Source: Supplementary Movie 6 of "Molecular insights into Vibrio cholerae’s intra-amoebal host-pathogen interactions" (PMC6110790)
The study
The authors infect the free-living aquatic amoeba Acanthamoeba castellanii with Vibrio cholerae, which can colonise the amoeba's contractile vacuole (its osmoregulatory organelle), and use bacterial mutants to test which bacterial factors matter for life inside this host.

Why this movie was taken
It is part of the tests of flagellum-based motility. Amoebae were infected with a 1:1 mixture of wild-type bacteria (dsRed, red) and flaA-deleted bacteria (GFP, green), which lack the major flagellin and are non-motile. An amoeba with both strains in the same contractile vacuole was followed by time-lapse confocal microscopy. This is a short section of a longer recording (begun 15 h after first contact), shown at slower speed. Panels: red channel (top left), green channel (top right), transmitted light (bottom left), merge (bottom right). The printed clock restarts at 0 and runs to 0.2503 h (about 15 min); 31 frames, about 30 s apart if evenly spaced. Scale bar 10 µm.

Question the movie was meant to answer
How are the motile and non-motile bacteria distributed within the host over time, and do the two strains differ?

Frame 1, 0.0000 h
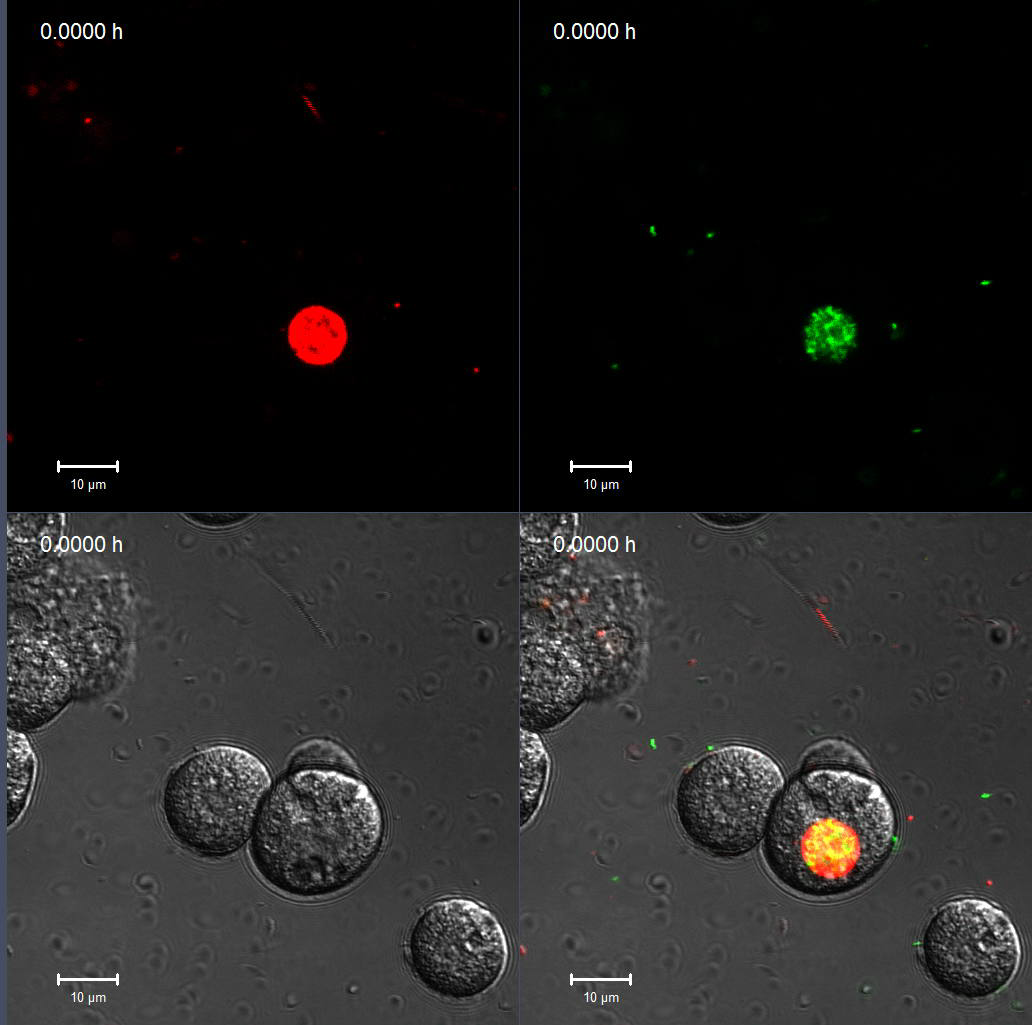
The Acanthamoeba at the centre carries a mixed colony of Vibrio cholerae in one vacuole, identified by the study as its contractile vacuole. Normally this organelle collects excess water and expels it by fusing with the plasma membrane; here it has become a bacterial niche. The dsRed wild type can build a flagellum and swim, whereas the GFP-marked flaA mutant lacks the major flagellin and cannot, so sharing one compartment tests what motility does for bacteria in the same host.

At this moment the colony is confined: both strains occupy a sharply bounded sphere about 10 µm across, and no comparable signal fills the surrounding cytoplasm, so the vacuole membrane is probably intact. The wild type fills it almost evenly apart from a few gaps, while the mutant forms a patchy network of clumps. Probably swimmers mix through the lumen and non-motile cells stay aggregated, although near-saturated dsRed could hide structure. Outside, a long serrated dsRed track looks like a wild-type cell swimming during the scan, whereas mutant cells appear as compact rods or spots.

The host is round and smooth-edged, like several neighbours, which suggests encystment; those neighbours hold no comparable colony. A spread amoeba nearby has only scattered dsRed spots, perhaps in food vacuoles.

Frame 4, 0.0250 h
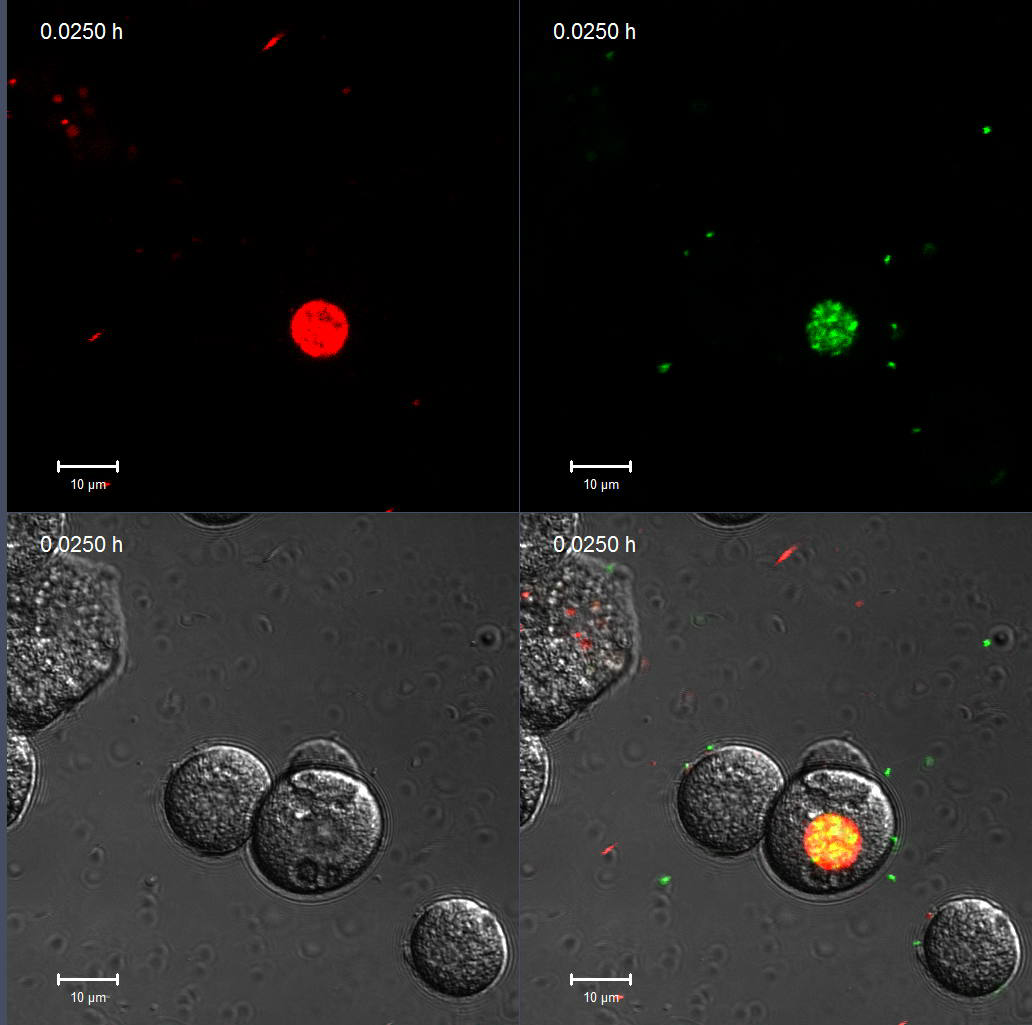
The infected amoeba is still active inside its rounded outline. Over these 90 seconds a pair of round vacuoles sharpens on one side of the colony. On the other side, under the small cell pressed against the host, a bright-rimmed compartment roughly 3 µm across starts to show, and the colonised vacuole moves about 1 µm toward it. Cytoplasmic flow or filling vacuoles could do this, though some of it may be structures entering focus. If the host is encysting, it is probably not yet a dormant cyst.

The vacuole keeps both strains confined at nearly constant size (9.6-9.9 µm), with no sign of expulsion. The mutant clumps change in detail, but one group of dsRed-poor gaps persists, so the wild type is not completely mixed through the lumen, even if it swims there.

Outside, several mutant cells stay put against the rounded amoebae, probably adhering. Other mutants also change position between frames, presumably by drift, so displacement alone does not prove swimming; the streaked wild-type cells are better evidence. The spread amoeba reshapes its margin as its dsRed-containing compartments shift, as expected of a trophozoite.

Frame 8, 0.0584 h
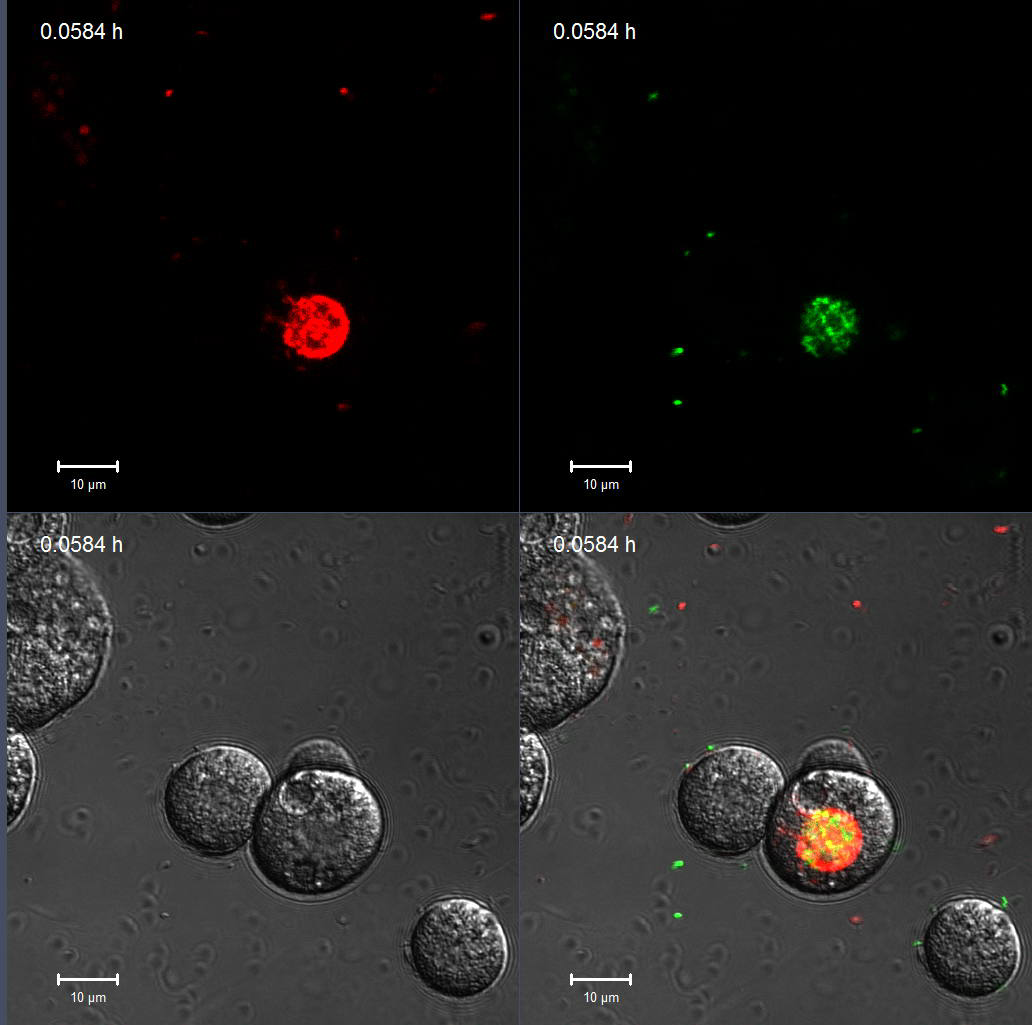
The colonised vacuole appears to give way, and wild-type bacteria begin entering the host cytoplasm. The colony stays sharply bounded through 0.0501 h, but in that frame it widens from 9.7 to 10.2 µm while both reporters dim, as expected if the vacuole took up water, though a focus change is possible. About 30 seconds later the side facing the attached round amoeba is ragged, and dsRed cells or small groups extend beyond it while the opposite edge remains smooth. This suggests a local breach of the vacuole membrane. Because most escaping signal lies inside the amoeba's intact outline, intracellular rupture fits better than normal discharge through the plasma membrane, although no membrane marker shows the opening.

The flaA mutant colony becomes looser and irregular but sends out no comparable spray. Swimming probably lets the wild type exploit the opening first, while non-motile cells remain clumped; the strains' different brightness and starting positions could contribute.

The small compartment beside the colony fills into a clear round vacuole, from roughly 4 µm at 0.0334 h to 6 µm at 0.0584 h, next to the side that breaches. The host is therefore still collecting fluid in another compartment, but these frames do not show whether this caused the rupture.

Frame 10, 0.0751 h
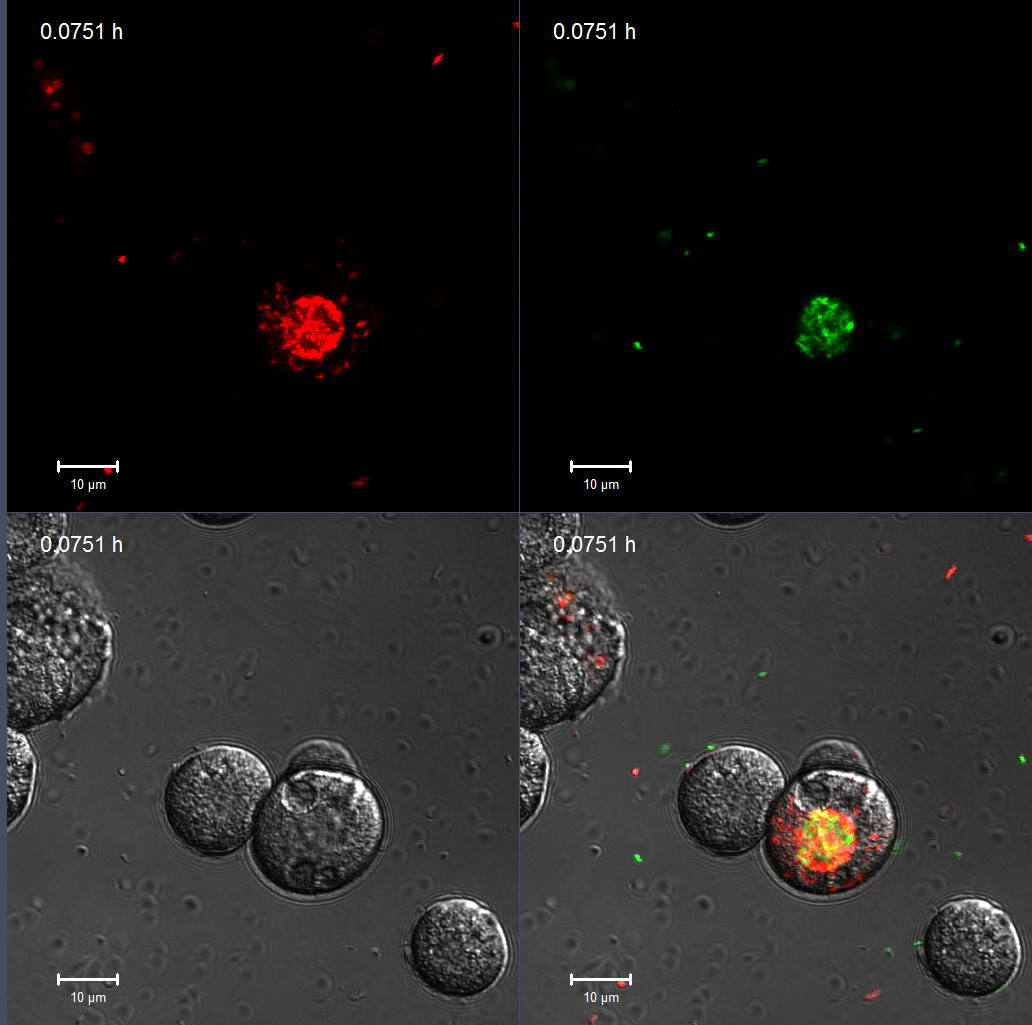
Wild-type Vibrio are now spreading through the host cytoplasm, while the flaA mutant stays where the vacuole was. At 0.0667 h dsRed cells still emerge mainly from the ragged breach side, but an elongated dsRed signal already lies beyond the opposite edge. By 0.0751 h separate cells surround much of the colony and approach the host's periphery. Either bacteria swam around from one breach or the membrane opened more widely.

The remaining dsRed mass gains larger gaps and stays ragged on the breach side, and its signal falls by roughly a sixth from 0.0501 h as cytoplasmic signal rises, consistent with swimmers leaving it. Its opposite edge is still fairly smooth, as if membrane or matrix holds there. The GFP colony shifts about 0.7 µm toward the breach and rearranges internally, but keeps nearly the same footprint. Cytoplasmic flow should carry both strains, so this difference favours flagellar motility; clumping or remaining membrane could also hold the mutants back. Single mutants are detectable outside the host, which weakens the brightness explanation.

The amoeba keeps its round outline and its vacuole beside the colony, so the bacteria have escaped into the cytoplasm without visible host lysis.

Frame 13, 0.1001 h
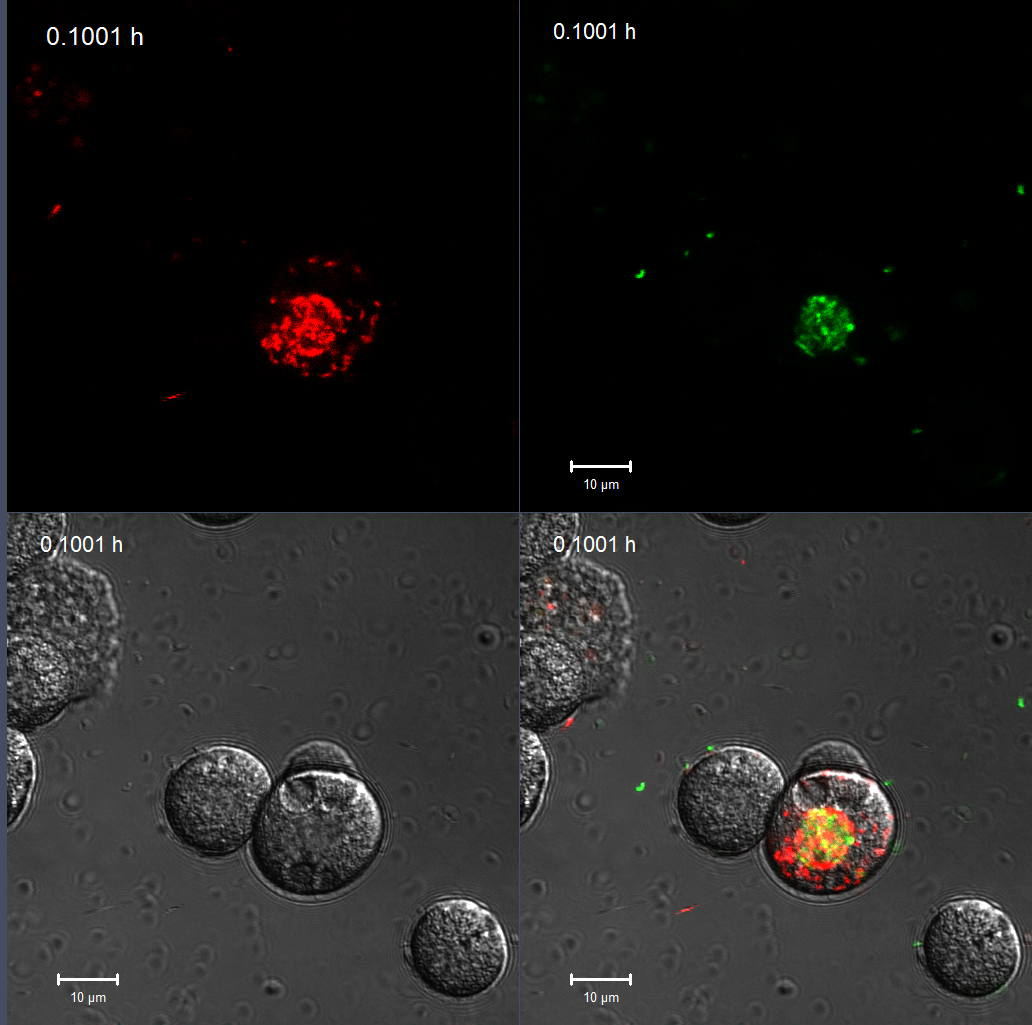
Wild-type Vibrio now reach much of the host's cytoplasm, but remain densest beside the breach, where over half of the escaped dsRed signal lies at 0.1001 h. Smaller groups collect along the boundary. They first form an arc along the side opposite the breach (0.0834 h), then line the edge under the small attached cell (0.0918 h), and hold both positions at 0.1001 h. The intact round outline suggests that the plasma membrane still retains them. A jagged dsRed signal crosses the host's edge at 0.0918 h, but does not establish an exit, because a swimmer outside would look the same.

The escaped bacteria mostly appear as compact rods or spots, unlike streaked swimmers outside, so crowded cytoplasm probably slows them; cytoplasmic flow may also help spread them. The central dsRed mass becomes more granular, yet many wild-type cells remain among the mutants, perhaps trapped in the clump or by residual membrane.

The flaA colony keeps nearly the same footprint. One small GFP spot appears beside it, within the host's outline, possibly an early displaced mutant or one lying on the host's surface. Retention may therefore be strong but incomplete.

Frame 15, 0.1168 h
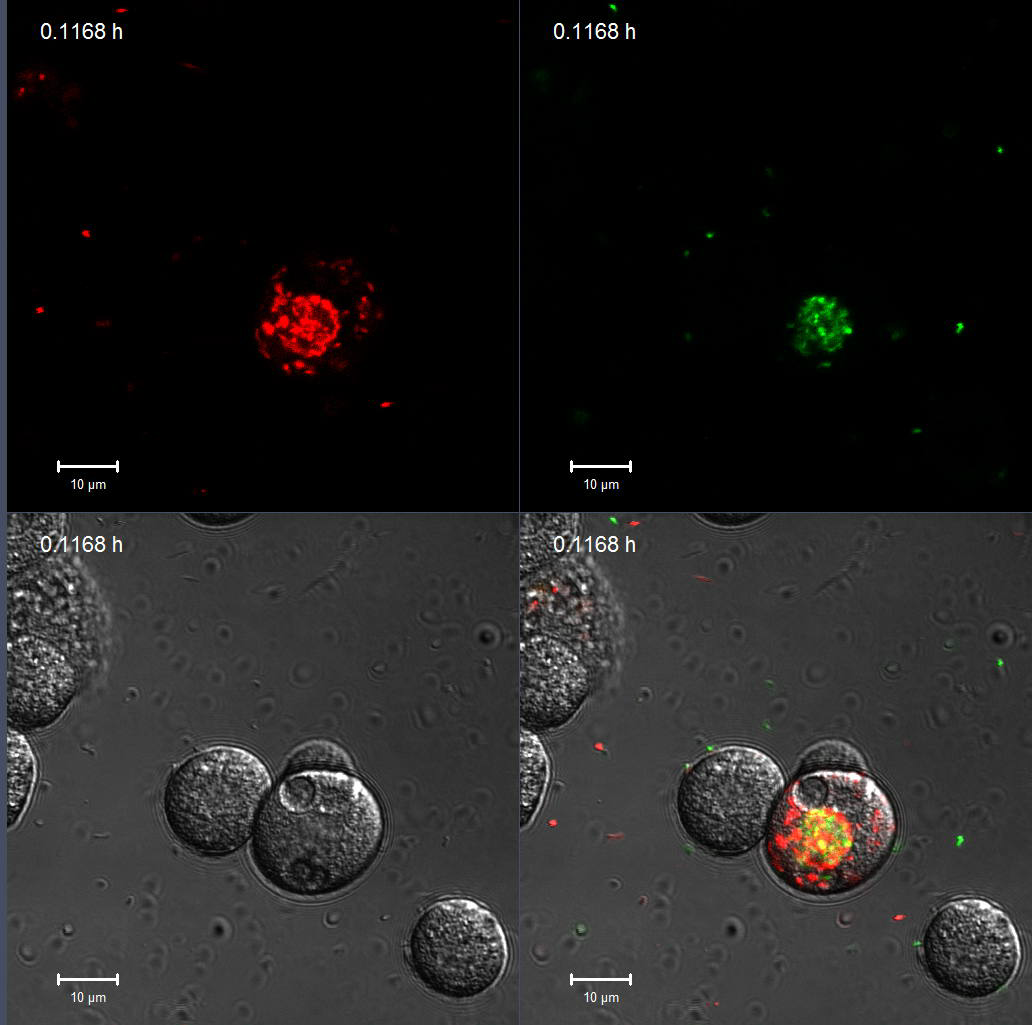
Wild-type Vibrio keep redistributing through the host cytoplasm rather than settling at its boundary. Over this minute, the arc along the edge under the attached cell breaks up and dsRed cells collect along one flank of the clear vacuole, while the sector around the paired vacuoles loses about half its signal. Swimming, cytoplasmic flow and movement out of the optical section could all contribute. The clear vacuole's lumen stays nearly free of dsRed, so its membrane probably still excludes the bacteria, and damage looks selective for the colonised compartment.

Many wild-type cells remain in the old colony, whose dsRed loss has slowed, and a curved, rather smooth dsRed edge persists on the side away from the breach. Residual membrane may still hold them there, though no marker shows it.

The flaA colony barely changes. Its stray GFP spot moves about 6 µm around the colony to the paired vacuoles, with an intermediate position at 0.1085 h, so it is probably one cell travelling near 0.1 µm/s. Cytoplasmic flow can probably carry a freed non-motile mutant, which suggests that clumping or residual membrane helps retain the others. The host's outline remains intact.

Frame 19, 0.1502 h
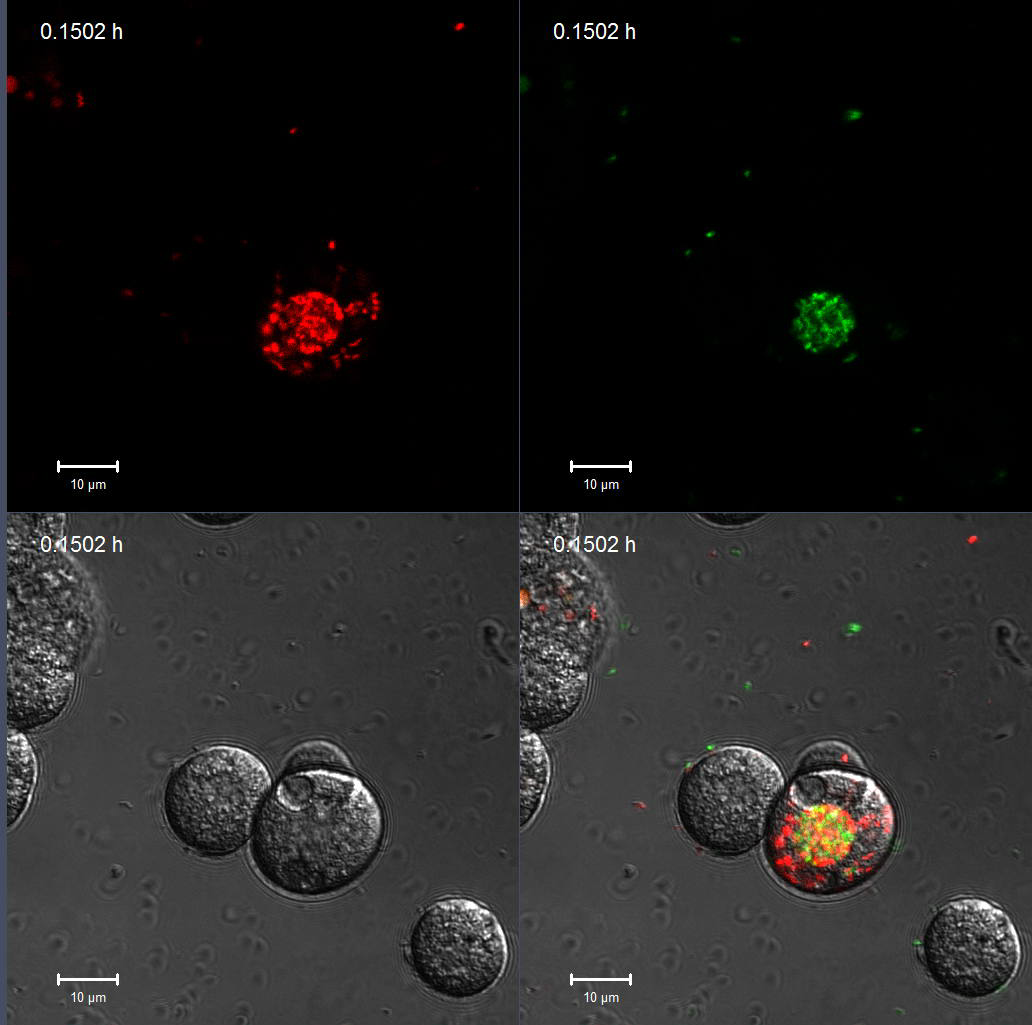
Wild-type Vibrio keep circulating through the host cytoplasm, while the flaA mutant stays at the old vacuole site. By 0.1502 h dsRed cells have thinned along the edge under the attached cell and strongly repopulate the flank opposite the breach, with only a partial return around the paired vacuoles. The earlier loss there was therefore probably redistribution or a shift out of focus. A serrated dsRed signal near that flank suggests a cell moving during the scan, so some bacteria may still swim in cytoplasm, though flow remains possible.

The GFP colony is slightly wider (about 9.2 against 8.7 µm) and tightens from an irregular outline into a rounded network with gaps by 0.1418 h, still mixed with many wild-type cells, as if clumping or leftover membrane holds both. The stray mutant stays by the paired vacuoles until 0.1335 h, drops from view at 0.1418 h, and a GFP rod lies about 5 µm back along its earlier path at 0.1502 h. If this is the same cell, flow moves it to and fro rather than steadily outward.

The host stays round and its clear vacuole persists; the paired vacuoles press together at 0.1168-0.1418 h, then blur at 0.1502 h, probably by focus. In the spread amoeba, a compartment with both markers shifts inward, probably a food vacuole.

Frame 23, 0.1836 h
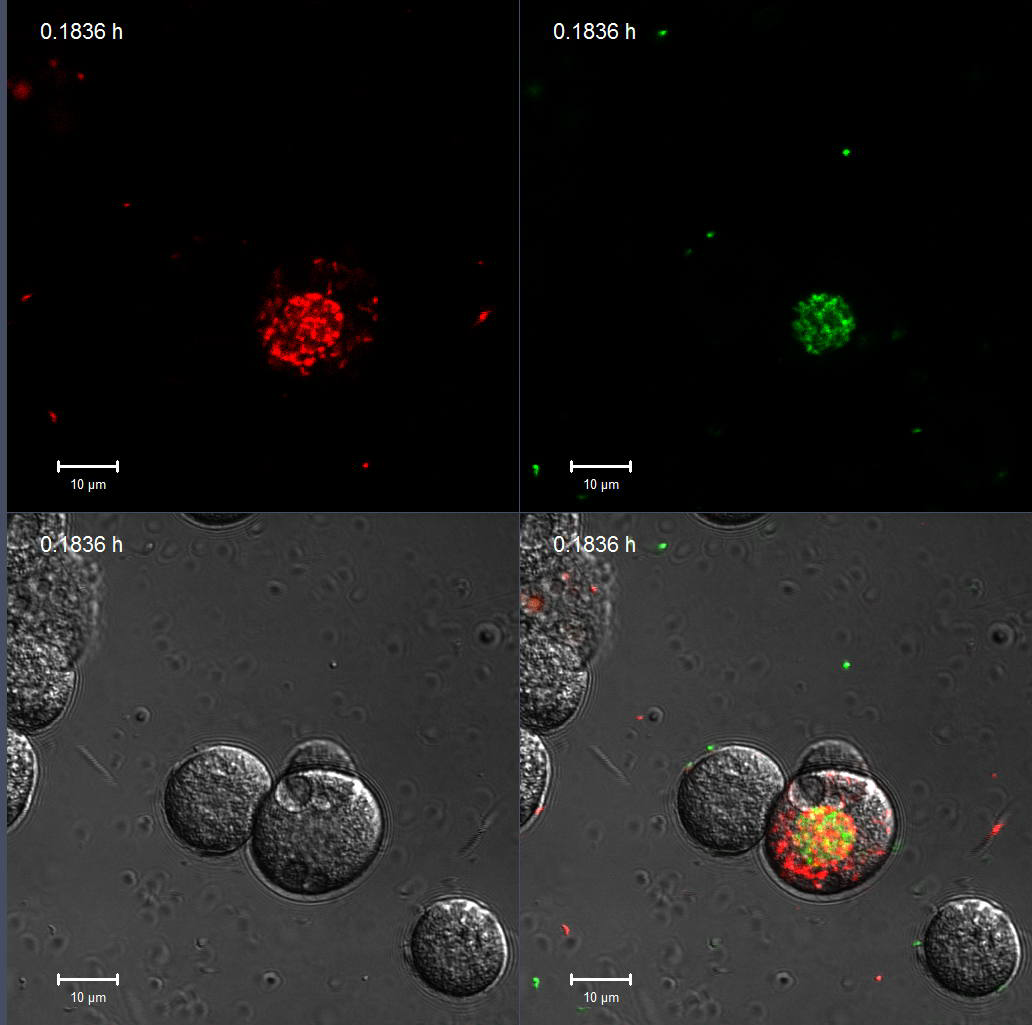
Wild-type Vibrio keep shifting within the host cytoplasm, now mostly towards the breach side. By 0.1669 h dsRed cells crowd the sector between the breach and the paired vacuoles while the opposite flank loses most of its signal. They then spread partly along the breach flank by 0.1752 h, and a few reappear near the clear vacuole by 0.1836 h. This shifting favours continued transport by swimming, cytoplasmic flow or both, and the host's outline still retains the bacteria.

The flaA colony keeps its position and width under the same conditions. Its stray GFP rod sits slightly farther out at 0.1585 h, dims at 0.1669 h as if leaving focus, shows faintly against the colony's edge at 0.1752 h, and is gone by 0.1836 h. It has thus been carried around the colony without getting clear of it, and very few mutants are detectably displaced. Many wild-type cells remain in the clump too, so lack of motility alone may not explain retention.

The paired vacuoles are clearer again from 0.1585 h, so their blurring was brief, through refilling or focus. Outside, a serrated track in transmitted light coincides with a dsRed streak, supporting wild-type swimming in the medium.

